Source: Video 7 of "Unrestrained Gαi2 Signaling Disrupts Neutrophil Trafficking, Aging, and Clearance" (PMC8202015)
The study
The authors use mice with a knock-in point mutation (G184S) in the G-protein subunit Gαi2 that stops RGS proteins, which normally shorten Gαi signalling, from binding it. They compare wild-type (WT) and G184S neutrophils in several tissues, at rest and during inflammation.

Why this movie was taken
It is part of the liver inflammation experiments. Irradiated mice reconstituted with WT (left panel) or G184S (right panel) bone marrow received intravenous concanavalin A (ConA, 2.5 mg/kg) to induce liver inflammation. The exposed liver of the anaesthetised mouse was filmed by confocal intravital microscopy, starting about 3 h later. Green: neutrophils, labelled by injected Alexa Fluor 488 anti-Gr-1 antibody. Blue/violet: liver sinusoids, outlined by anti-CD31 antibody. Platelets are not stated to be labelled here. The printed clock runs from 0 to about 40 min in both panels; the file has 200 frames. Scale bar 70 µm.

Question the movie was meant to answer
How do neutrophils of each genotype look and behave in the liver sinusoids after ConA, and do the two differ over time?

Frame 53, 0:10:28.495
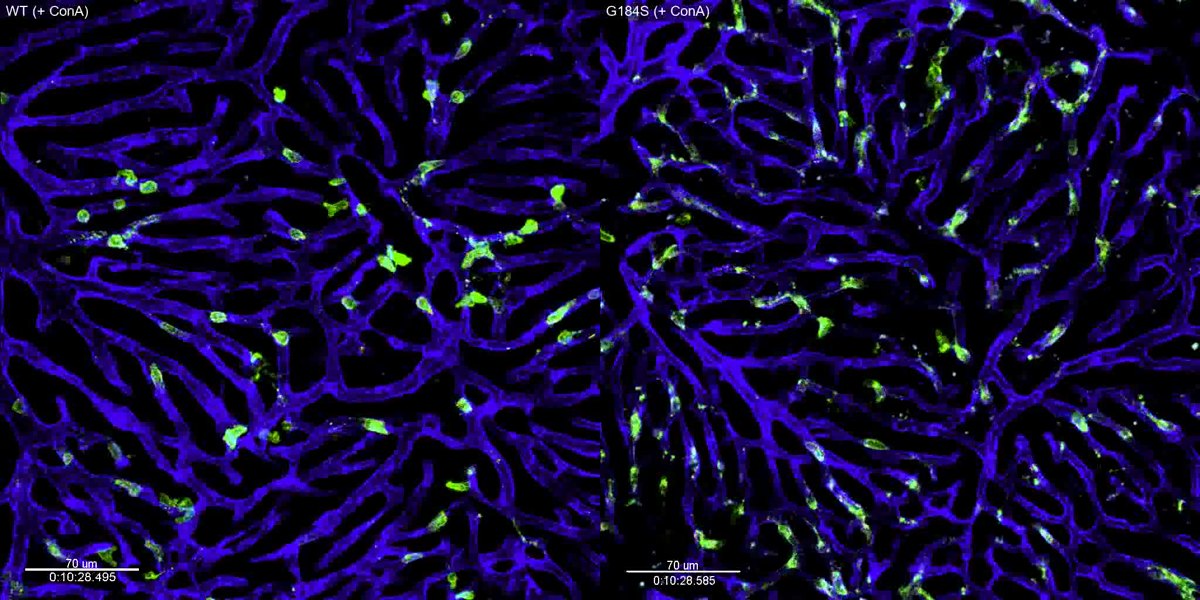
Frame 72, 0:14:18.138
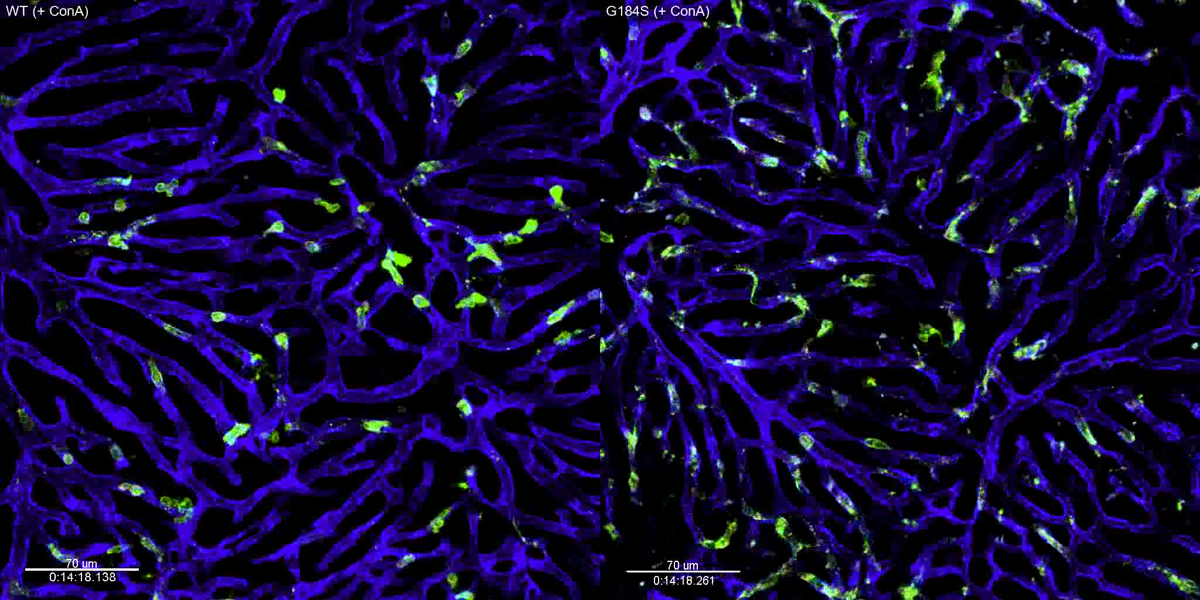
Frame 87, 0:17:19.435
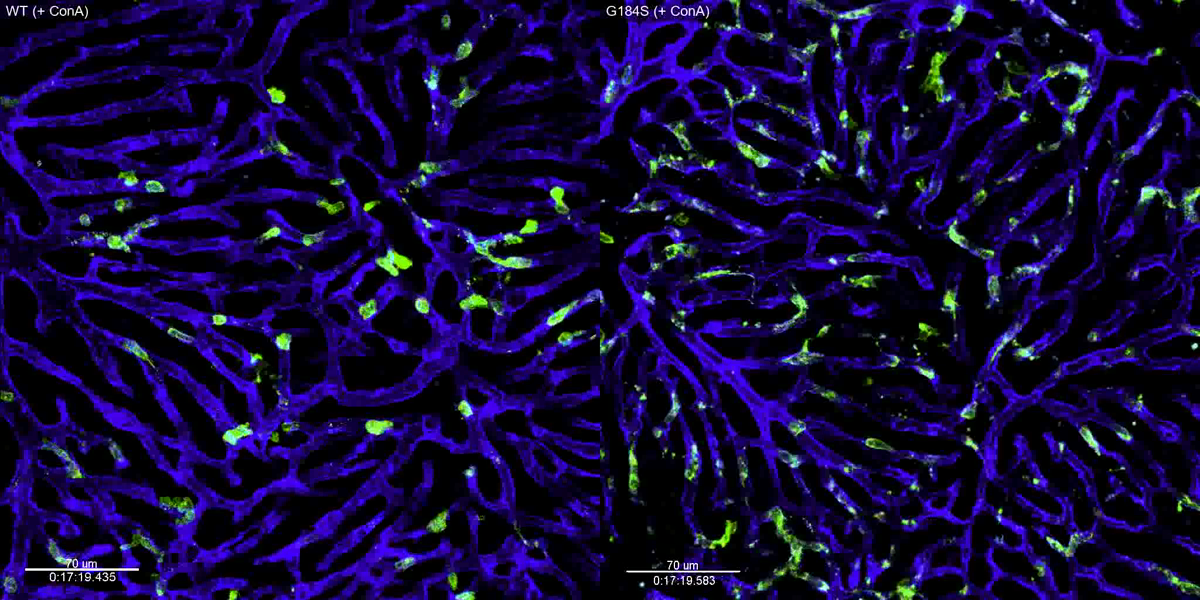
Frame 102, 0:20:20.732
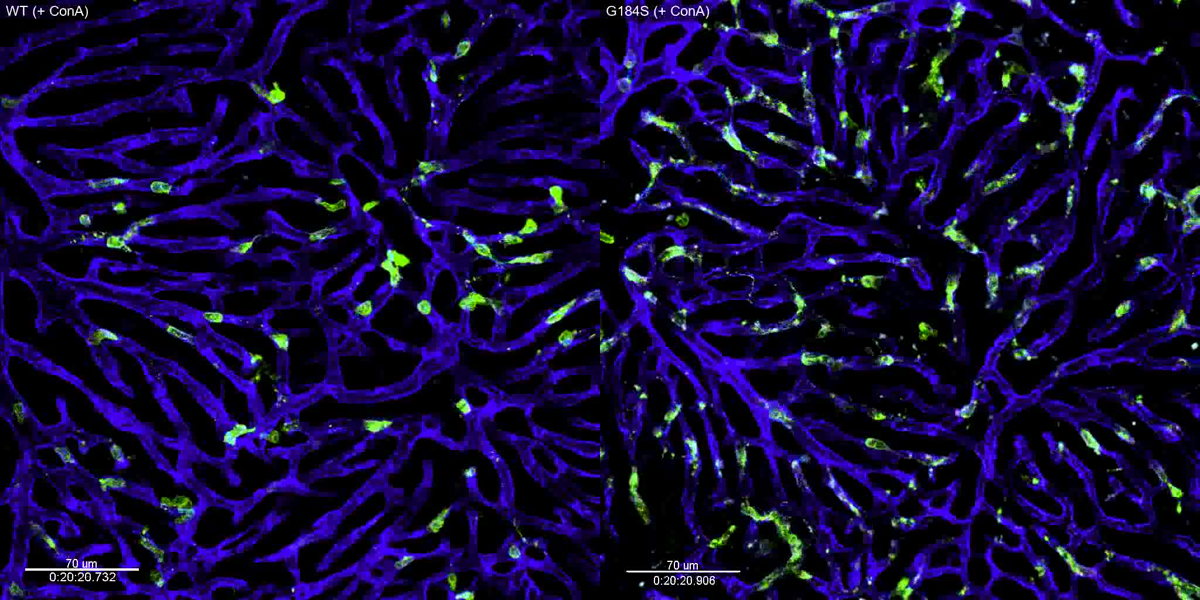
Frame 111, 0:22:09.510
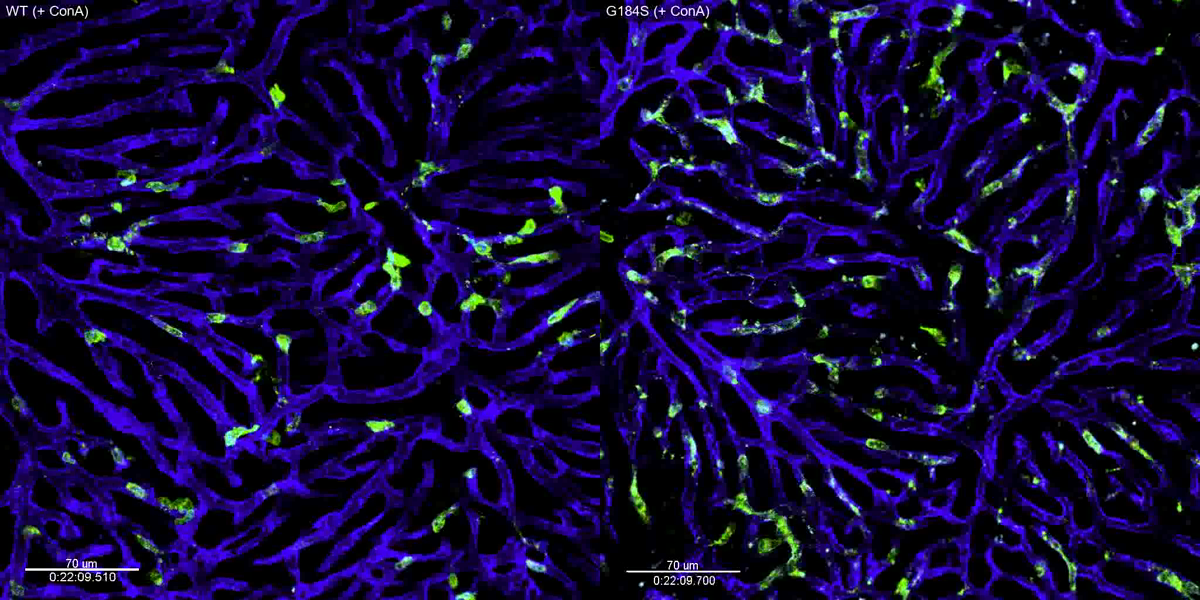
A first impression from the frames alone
Slow, persistent one-way crawl along the largest vessel for about 20 minutes. Seen: a Gr-1-labelled body leaves the former thick train in a tributary and appears at successive positions along the trunk, always toward the same end, from about frame 46 to frame 154. Another body is ahead of it around frames 109-120. Rough scaling from the bar suggests about 100 µm in about 20 min, near 5 µm/min and slower than the sinusoid crawlers. Inference: this is probably adherent crawling on a wide wall, with much stronger directional memory than the stop-and-reverse movement in sinusoids. It could follow or oppose flow, or read a graded cue along the vessel. The notes emphasise short fast runs and do not describe this slow mode.

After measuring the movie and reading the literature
Several cells share this vessel, both ways
A white blood cell does appear to creep along the widest liver vessel, but at least three cells touch along that path so one cell cannot be followed throughout, and two others use a short part of the vessel in the opposite direction.

After concanavalin A, Gr-1-labelled cells crowd the G184S liver sinusoids. The first reader saw one body leave a tributary and creep for about 20 minutes along the largest vessel, and proposed a slow mode with strong directional memory. The test that would show this, persistence sorted by vessel calibre with flow labelled, has not been run and flow cannot be read from this movie.

The movement is real. The panel shifts by at most about 2 pixels, while the bright trace covers 106 µm in 22 minutes, 4.8 µm/min, starting from the sinusoid train.

One cell cannot be followed throughout. Body A moves at 2.9 µm/min to frame 92. B arrives from behind at 14.0 and C enters from a side branch. All three touch at frames 95-105, and C is probably the body then ahead. The rear body stalls, runs at 10.1 µm/min, and meets another body at frames 130-138. Integrated brightness cannot tell who continues, because A alone varies twofold. One persistent cell with stalls, or a handover, are about equally likely.

Direction is mixed. Of five cell-sized bodies followed in the trunk, three go to upper left and two the other way. The two cover only about 20 µm of the upper trunk and shift slightly to upper left first. In the lower trunk both bodies, and later a small spot, go to upper left, so flow or a cue along that stretch is not excluded.

The contrast with sinusoids is weak. A's speed lies within the middle half of 40 moving G184S tracks (2.26-5.06 µm/min). Their high straightness, 0.95, comes partly from selecting tracks that moved. In the reader's favour, the longest automatic track is in this trunk. Against, one narrow sinusoid shows about 150 µm of apparently one-way movement (with one uncertain crossing), and one Video 9 cell crawls one way in a sinusoid.

The liver figures, Figure 6 and Supplementary Figure 7, give counts and stills. The text reports sinusoidal crawling for Video 9 and longer, straighter intraluminal G184S tracks in cremaster. Liver neutrophil crawling has been tracked in ischaemia-reperfusion, and venular crawling at similar speeds is published.

I conclude that this is ordinary intravascular crawling in a shared vessel (about 80%). Adhesion mechanism and relation to flow are inferred or unknown. What remains is one vessel in one movie.

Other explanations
1. One cell makes the whole trip: not a competing mechanism but an open identity question, about even. For: a bright body always advances; the longest automatic track. Against: 2 contacts.
2. Calibre-specific slow persistent mode (about 7%). For: A's smooth 9 min stretch; the longest automatic track is here. Against: B and C at 13-14 µm/min in the same trunk; A's speed is within the panel's usual range; long one-way movement in 1 sinusoid here and 1 in Video 9. A second larger G184S vessel has a trace one way and then one returning (by eye; same or different cell unknown).
3. Flow-driven sliding or a graded cue along the vessel (about 10%). For: 3 of 5 cell-sized bodies and the small spot go to upper left, including 2 of 2 in the lower trunk. Against: 2 of 5 go the other way in the upper trunk, and there are long stalls. Not excluded, since flow may differ at the branch.
4. Drift, focus or compression artefact (about 3%): drift at most 2 px, neighbouring bodies stay in place.

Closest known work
Nearest for liver: PMC5770890 (opened at passages), confocal intravital tracking of neutrophil crawling velocity, path, displacement and meandering in mouse liver; same behaviour, but ischaemia-reperfusion and not G184S. PMC8202015 (opened, source): G184S intraluminal crawling and straighter attached tracks in cremaster. PMC4007766 (opened at passages): cremaster crawling, 10.4 µm/min in WT and 6.3 in ICAM-2 KO, continuous or stop-start, mostly with or across flow. PMC10503216 (opened at passages): in vitro, crawling about half with and half against flow. PMC7527534 (opened, review): iNKT cells crawl along sinusoids without directional bias. What is left as new: only that G184S neutrophils after ConA also crawl in a wider convergent vessel, seen in one vessel of one movie.

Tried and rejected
Drift (at most 2 px) and repeated frames (73 near-duplicates) do not explain the movement. Counting cells by integrated green failed: A alone varies about twofold. Vessel identity and flow direction: no usable marker. WT trunk kymograph has few moving bodies and only 8 WT tracks moved over 20 µm, so it is no direction control. Not run, and no calls remain: tracks sorted by calibre, a systematic count of reversals in sinusoids, Video 3 measurement. First script ran out of memory and was rerun.

